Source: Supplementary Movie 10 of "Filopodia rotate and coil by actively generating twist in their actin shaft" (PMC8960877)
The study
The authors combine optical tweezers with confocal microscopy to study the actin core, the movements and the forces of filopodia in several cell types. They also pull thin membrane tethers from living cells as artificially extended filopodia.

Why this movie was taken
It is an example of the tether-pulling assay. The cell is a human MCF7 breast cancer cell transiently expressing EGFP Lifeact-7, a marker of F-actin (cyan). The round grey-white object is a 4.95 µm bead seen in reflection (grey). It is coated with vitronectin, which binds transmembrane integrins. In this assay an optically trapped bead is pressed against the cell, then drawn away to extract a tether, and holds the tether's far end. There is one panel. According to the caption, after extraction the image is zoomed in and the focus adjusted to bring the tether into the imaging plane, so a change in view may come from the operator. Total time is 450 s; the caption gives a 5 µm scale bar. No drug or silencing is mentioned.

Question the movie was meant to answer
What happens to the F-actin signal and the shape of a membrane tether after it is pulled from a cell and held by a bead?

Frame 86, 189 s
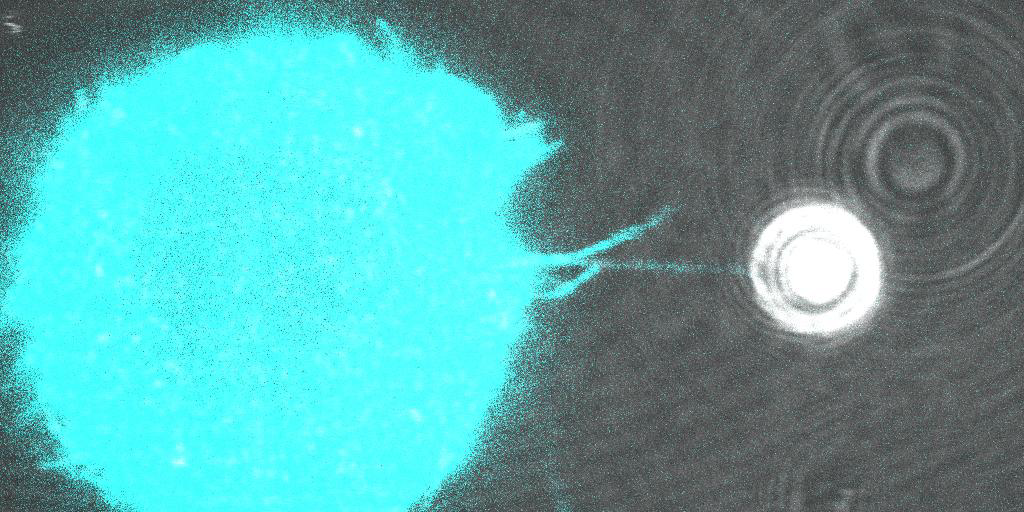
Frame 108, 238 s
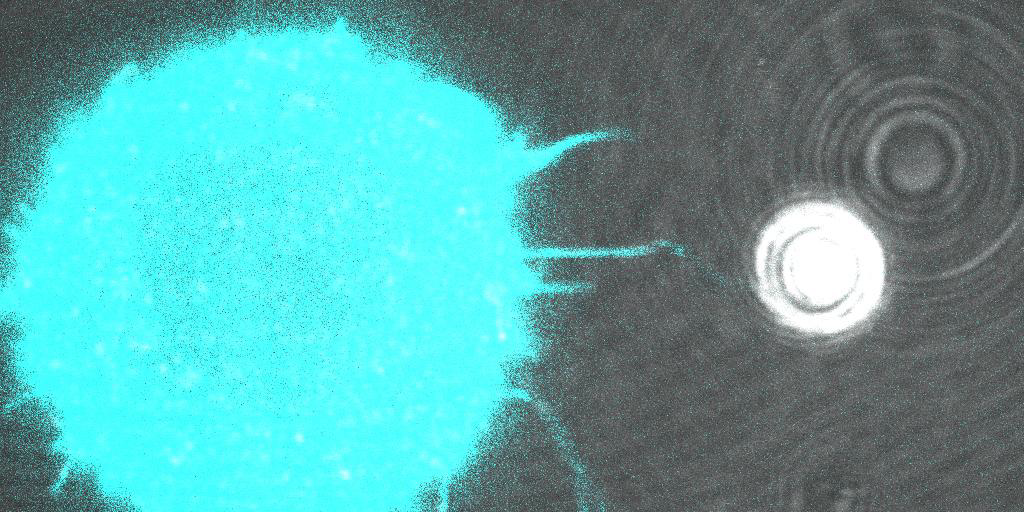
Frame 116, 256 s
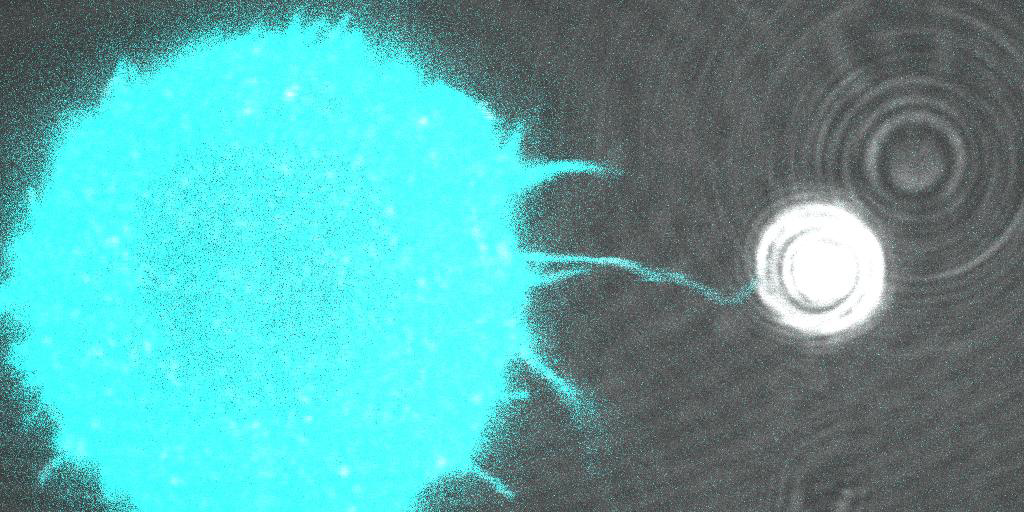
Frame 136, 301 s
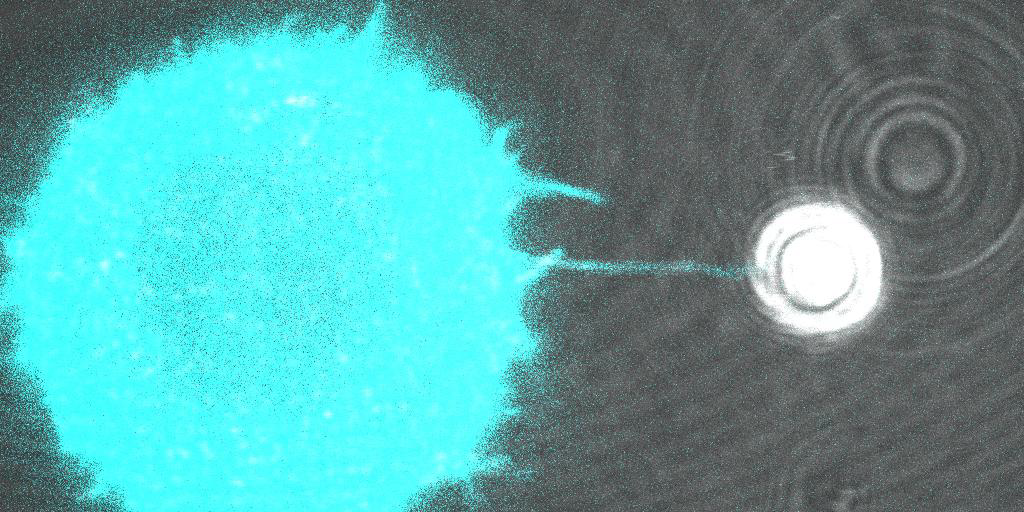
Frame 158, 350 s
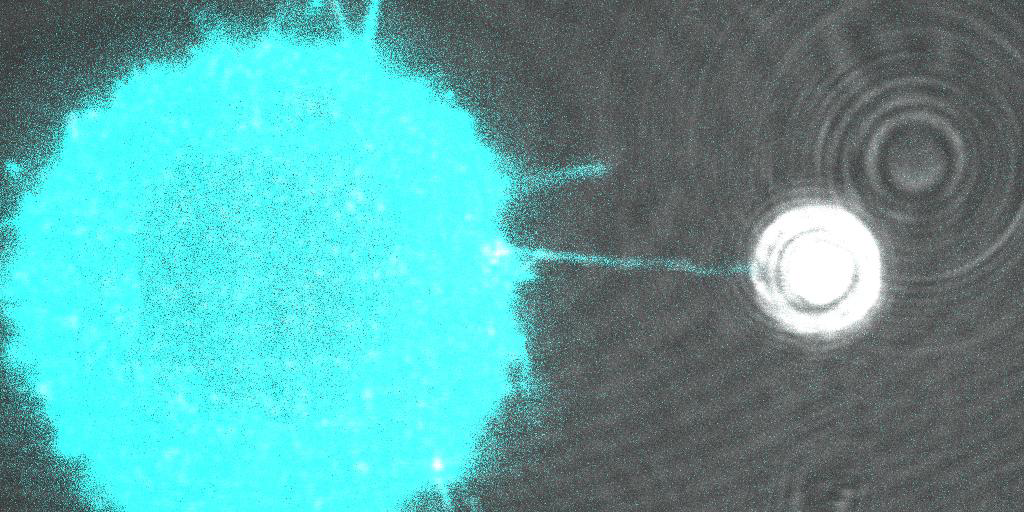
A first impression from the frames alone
The tether takes several-lobed bends that change side, not a single bow. Seen: one arch at 218 s, a hook at 238 s, an S-shape with a dip beside the bead at 256 s, a sag followed by a rise at 270 s, nearly straight at 281-307 s, a dip beside the bead at 321 s, and a shallow S at 334 s. The distal bend leaves focus and returns on the other side around 245-252 s. Known: a bundle compressed inside a tensioned tube can buckle into higher modes or a helix, and twist gives a similar projection. Inference: the alternation of side and the loss of focus fit an intermittently turning helical core better than plain slack. Projection alone cannot prove rotation or handedness.

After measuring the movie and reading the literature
Pulled cell tether bends while pulling weakly
In one tether pulled from a breast cancer cell, the actin-filled strand bent only at times when it was pulling the bead weakly, and the bend flipped from side to side without looking like a steadily turning corkscrew, but most sudden losses of pull were not followed by bending.

What could not be tested comes first: this tether has no calibrated force trace, no 3D data, no actin or myosin control and no readable second tether. In Movie 11 the same test gave the opposite sign on poor traces. The claims below concern one tether.

The bends are real. Traced against the chord they reach 26 px (0.95 µm), while the same tether late in the movie deviates by 1.1 px. The sequence is arch, hook, opposite sag, S-shape with a dip at the bead, shallow sag, straight, a second dip and a second opposite sag. Most frames show one lobe; clear two-lobed shapes last about three frames. From frame 107 no straight strand is hidden behind the bent one, although the same test resolves two strands at frames 15-18, when a neighbouring filopodium lay along the tether.

The helical reading is partly supported. Two of five side changes pass through loss of focus, so out-of-plane motion is likely there; three do not. A steadily turning full-wavelength helix projects as two equal shape modes (49% and 48% in a synthetic control); the tether gives 91% and 6%, like one bow that flips or turns. A short helix or turning hook is still possible, and handedness is unreadable.

Weak pull goes with bending. The trapped bead serves as an uncalibrated gauge. From frame 93 on, all 31 frames bent above 6 px fall when the bead sits away from the cell, and bend size opposes pull (rho -0.83; -0.70 within frames 93-157). A static ring shows no such link.

Several measurements limit this. Only 3 of 7 assessable sudden losses of pull were followed by larger bends, and 22 of 53 weak-pull frames were not strongly bent. Straightening twice began while pull was still low. Frame-to-frame changes do not correlate. The hook's excess length, up to 405 nm, far exceeds the 34 nm bead step, so shaft was fed in or its end slid along the bead; that end swings 2.2 µm in 4.4 s. Weak pull permits bending here but does not suffice, and cause is untested.

The paper shows buckled tethers and force traces with sudden drops, and argues that filopodia buckle and pull at the same time. I found no plot of shape against force; Supplementary Figs. 3 and 14 were read as captions only. A paper on axonal nanotubes reports sudden force drops on actin detachment and helical buckling as actin retracts. This is a new case of a known kind. Calibrated force with fast 3D imaging in several tethers would settle it.

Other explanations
1. Turning helical core (the first reader's view and the paper's general model), about 20% as main cause of the side changes. For: focus is lost in 2 of 5 side changes. Against: 3 of 5 show no focus loss, and there is no travelling-wave signature (91/6% against 49/48%). Limits: the control was a full-wavelength, steadily turning helix, so a short helix or turning planar hook is not excluded; frames with under 80% of the strand traced were dropped or interpolated; handedness cannot be read from one plane.
2. Distal shaft end detached from, or sliding along, the bead: about 40% as a contributor, compatible with the best explanation. For: 2.2 µm swing of the bead-side end, large excess length, and a free filopodium tip sweeping beside the same bead at f15-19. Against: outside the focus losses the strand appears to reach the bead edge.
3. A second filopodium riding on the tether: about 10% during f107-156. True at f15-19 and f78-91; from f107 no second strand is detected.
4. Cell edge advancing to create slack: about 10%; edge-bend correlation 0.08-0.34, weak but positive in 8 of 8 edge measures.
5. Slow co-variation of bend and pull with no causal link: about 25%, given three supporting events, four contrary ones and no frame-to-frame correlation.
6. Drift, operator refocus or display artefact: under 5%; the static ring is stable and the proximal shaft stays visible when the distal part is lost.
Percentages overlap because some rivals are compatible.

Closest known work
Nearest: PMC13578904 (opened in passages), actin in membrane nanotubes pulled from axons. Force drops suddenly when actin continuity is lost, and helical buckling is frequent as actin detaches and retracts (21 buckling events, 6 tethers). Same: pulled tether, force failure and shaft bending together. Different: neurons, a visible actin break in most cases, a measured helical pitch. Left as new here: one MCF7 tether on a vitronectin bead, bends confined to weak-pull frames, and a flipping single lobe instead of a clear pitch.
PMC8960877 (source, opened): tether buckling and force drops, read as twist coexisting with traction; no joint time course seen.
PMC3605414 (opened in passages): theory of helical bundles in deformable membrane tubes; no force-drop data in the passages read.
Leijnse et al. 2015 (helical buckling and traction) and Bornschlögl et al. 2013 (reversible tip tethering) were searched for and not found openly; recalled as close, unread here, and either could already hold this result.

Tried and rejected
The first centreline trace clipped the arch at the window edge and was replaced. The plot label in a check has the bead sign reversed: by comparison with the bead centroid, positive is toward the cell. Frames 79-90 and 15-18 were left out of the bend statistics because the trace follows a separate filopodium. My first wording, that bends follow tension drops and straighten when tension returns, was dropped: 4 of 7 assessable drops had no larger bend, and two straightenings began while pull was low. Cell-edge advance as the source of slack was tested and is weak. Frame-to-frame correlation was null. The bend-bead test in Movie 11 gave rho +0.30 (p=0.02, opposite sign) from traces with early mistracking and bends near noise; it does not support the link.

